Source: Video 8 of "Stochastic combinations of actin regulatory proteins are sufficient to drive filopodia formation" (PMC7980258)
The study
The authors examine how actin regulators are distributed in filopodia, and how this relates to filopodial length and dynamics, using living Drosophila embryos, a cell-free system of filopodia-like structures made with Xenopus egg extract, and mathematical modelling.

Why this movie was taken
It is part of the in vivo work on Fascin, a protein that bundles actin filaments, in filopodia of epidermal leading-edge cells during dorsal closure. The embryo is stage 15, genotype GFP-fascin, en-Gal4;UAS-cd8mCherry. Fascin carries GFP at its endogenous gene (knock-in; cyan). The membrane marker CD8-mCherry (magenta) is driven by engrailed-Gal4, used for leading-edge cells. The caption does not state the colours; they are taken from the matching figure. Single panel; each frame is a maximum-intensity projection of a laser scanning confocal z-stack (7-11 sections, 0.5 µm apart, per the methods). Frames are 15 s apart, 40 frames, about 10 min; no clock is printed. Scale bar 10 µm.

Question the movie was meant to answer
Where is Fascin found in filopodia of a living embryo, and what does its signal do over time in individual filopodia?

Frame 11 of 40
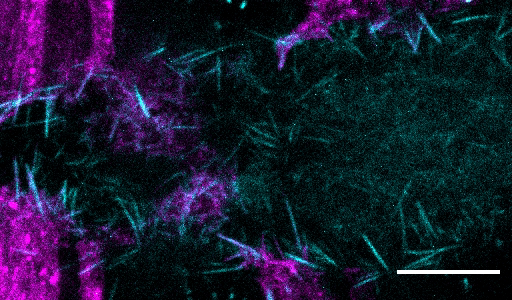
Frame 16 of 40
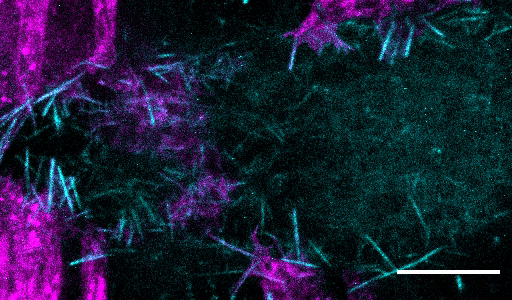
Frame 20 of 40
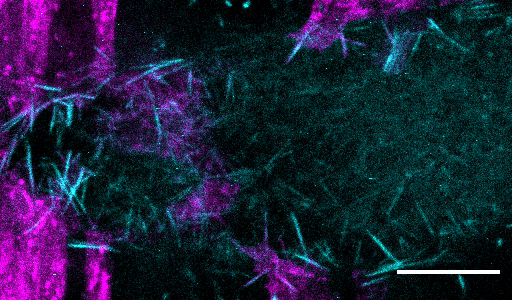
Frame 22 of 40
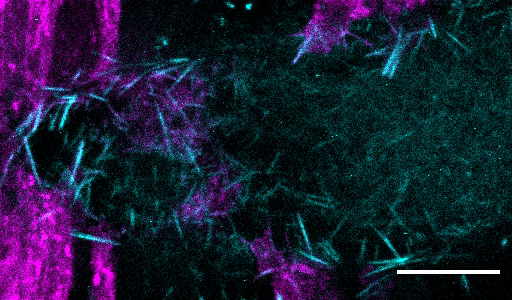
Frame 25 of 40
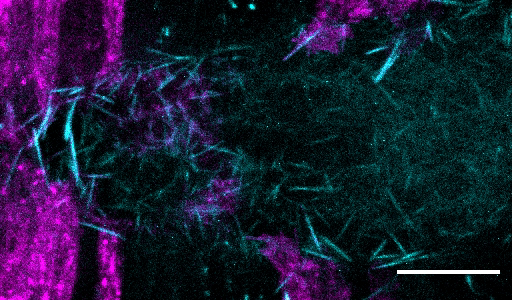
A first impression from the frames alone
A long-lived Fascin rod behind the leading edge turns steadily by about 45 degrees while keeping its length. The notes do not mention this rod. In frames: a faint strand becomes a bright straight rod by about frames 15-16, about 4-5 µm long by frames 18-20. It lies almost parallel to the epidermal edge rather than pointing into the gap. From about frame 16 to frame 26 it swings clockwise, from tilted up to tilted down, by roughly 40-45 degrees by eye. It then slows, dims, curves slightly and is still traceable near frame 33. The stripes beside it do not tilt by anything like this amount, so simple tissue shear does not explain the turn. Established: a bundle cross-linked by Fascin is stiff, and leading-edge filopodia usually turn over within minutes. Inference: it may be a lateral, cytoneme-like protrusion from the broad-stripe cell lying over or under its neighbours. Its left end stays near that stripe's border, and it looks more CD8-bearing late on. It could instead be an amnioserosa or haemocyte protrusion under the sheet, or a cortical bundle. Steady one-way turning suggests an active pivot or a flow at its root.

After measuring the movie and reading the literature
A sideways filopodium swings near the closing edge
In one movie of a fly embryo, one straight Fascin-rich rod lying sideways across neighbouring skin cells swings clockwise by about 40 degrees in two and a half minutes, and about nine other rods in the same movie make similar swings, so this looks like ordinary filopodial sweeping with an unknown share due to the moving tissue.

What could not be tested comes first. The movie is a projection, so the rod's depth is unknown; unlabelled cells have no membrane marker, so its owner is unknown; and local tissue shear could not be measured.

The rod itself is real (1 rod, 1 movie). A faint Fascin strand in the lower epidermal sheet brightens about fivefold and becomes a rod about 4 µm long across the unlabelled strip and the narrow stripe. It turns clockwise by 39-41 degrees over frames 16-26, about 0.27 deg/s, at nearly constant length. It then slows, dims and shortens. Two corrections apply: before frame 15 several strands merge, and by frames 25-32 the rod lies along the leading edge, not behind it.

The turn is not exceptional in this movie. Of 64 automatic Fascin tracks, 14 turn at least 30 degrees within ten frames, 9 clockwise and 5 the other way. Viewed one by one, this rod and 9 of the other 13 look like single swinging rods; 4 lie in crowds and may be swaps. Fast turns were not common elsewhere: 0 of 11 tracks in Video 1 and 1 of 23 in Video 2, movies with a different marker and stage. Sideways protrusions near the edge were seen in both.

How much the tissue contributes is open. The broad-stripe border tilts 9-11 degrees in the same sense, but the narrow stripe's borders give small or opposite values. These borders would also miss a shear in which left tissue rises faster than right, and the available estimate hints at one but is unreliable on the left. The claim that stripe tilt rules out shear is therefore too strong.

The reader's root near the broad stripe is probably reversed. The left end extends about 2.5 µm and is brightest in frames 14-23, and the authors say Fascin originates from the tip. That makes the left end the likely tip, by inference. Against it, faint signal extends 22-25 px to the right in frames 13-19 and then withdraws, and the left end sits beside the broad stripe. A small red excess in frames 28-29 is not sustained.

The source passages, Fig. 7 and Fig. 1 report Fascin coming and going, not turning. The nearest paper opened reports sweeping and rotating filopodia in cultured cells at similar speeds; another reports bending of Fascin-rich growth-cone filopodia. What is left as new is one embryonic example. Active pivoting and signalling are untested. Unprojected z-slices, a membrane label in all cells and a strain map would decide.

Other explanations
1) Tissue shear or zippering alone (about 18%). For: broad-stripe border tilts 9-11 deg clockwise, everything shifts right together, the rod ends parallel to the edge, and vertical shear is unmeasured. Against: the narrow stripe's left border hardly tilts or tilts the other way; the left end rises about 46 px while the strip front rises about 13 px (noisy); neighbouring swings go both ways. 2) Cytoneme-like process rooted in the broad-stripe cell, as first proposed (about 8%). For: left end within a few pixels of that border in frames 17-24; red on the shaft in the strip exceeds both flanks in frames 28-29 (47 vs 30/33; 63 vs 38/35), above the 0.09 red/green ratio of CD8-negative rods. Against: the left end is the one that extends; the red could be nearby CD8-positive membrane; no excess over both flanks in frames 26 or 31-33. 3) Amnioserosa or haemocyte process under the sheet (about 7%). For: collinear faint strand in frames 13-17 reaching the foot of another Fascin filopodium. Against: no cell body seen; the rod shifts right with the stripes. 4) Successive rods replacing one another after frame 16 (about 5%). Against: angle, position and intensity are continuous. Before frame 15 strand merging is likely. 5) Active pivot by a twisting actin core: a mechanism for the sweep, untested in a two-dimensional projection.

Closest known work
Nearest: PMC8960877 (opened by passages). Filopodia of cultured cells sweep and rotate, mean tip speeds 0.4±0.4 deg/s free and 0.1±0.1 deg/s in collagen. Same: sweeping, similar speed (0.27 deg/s here). Differs: cultured cells and 3D axial rotation. What is left as new: only one more example, in a living embryo's epidermis and for a rod lying sideways across cells. PMC9068697 (opened by passages): growth-cone filopodia with stiff Fascin-rich segments that bend or move at a cofilin-rich base; neurons, and cofilin not imaged here. PMC5339884 (opened by passages): leading-edge filopodia and zippering in dorsal closure; no rod rotation in the passages read. PMC7980258 (source, opened by passages): Fascin from the tip, no rotation. PMC5565369 (not opened, abstract opening): Hedgehog cytonemes in Drosophila epithelia; no link shown here.

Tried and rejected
Camera drift: the debris readout was too noisy to use; pure translation cannot turn a rod. Splice or repeated frames: frame-to-frame differences are smooth and none is zero. My first estimate that tissue tilt explains 20-25% of the turn was withdrawn: a second measurement gives different values by border and row range, from 11 deg clockwise to 3.6 deg the other way, and border tilt cannot detect vertical shear. Vertical tissue motion: narrow stripe reliable (0.93-0.95), broad stripe not (0.55-0.66). Strip front: outliers at frames 19, 29 and 31. Retrograde flow of a Fascin patch: the brightest point retreats about 2 µm in the tissue frame while fading, and much of the apparent travel is tissue motion; no flow rate claimed. Steadily rising CD8: red excess over both flanks is not sustained; it is absent at frame 26 and 31-33. Track survey: simple automatic linker; it recovered this rod, and after viewing all 14 swings I count 4 of the other 13 as possible swaps. Other movies' fast turns: 0 of 11 and 1 of 23, which speaks against fast turning being common at other stages or with other markers.

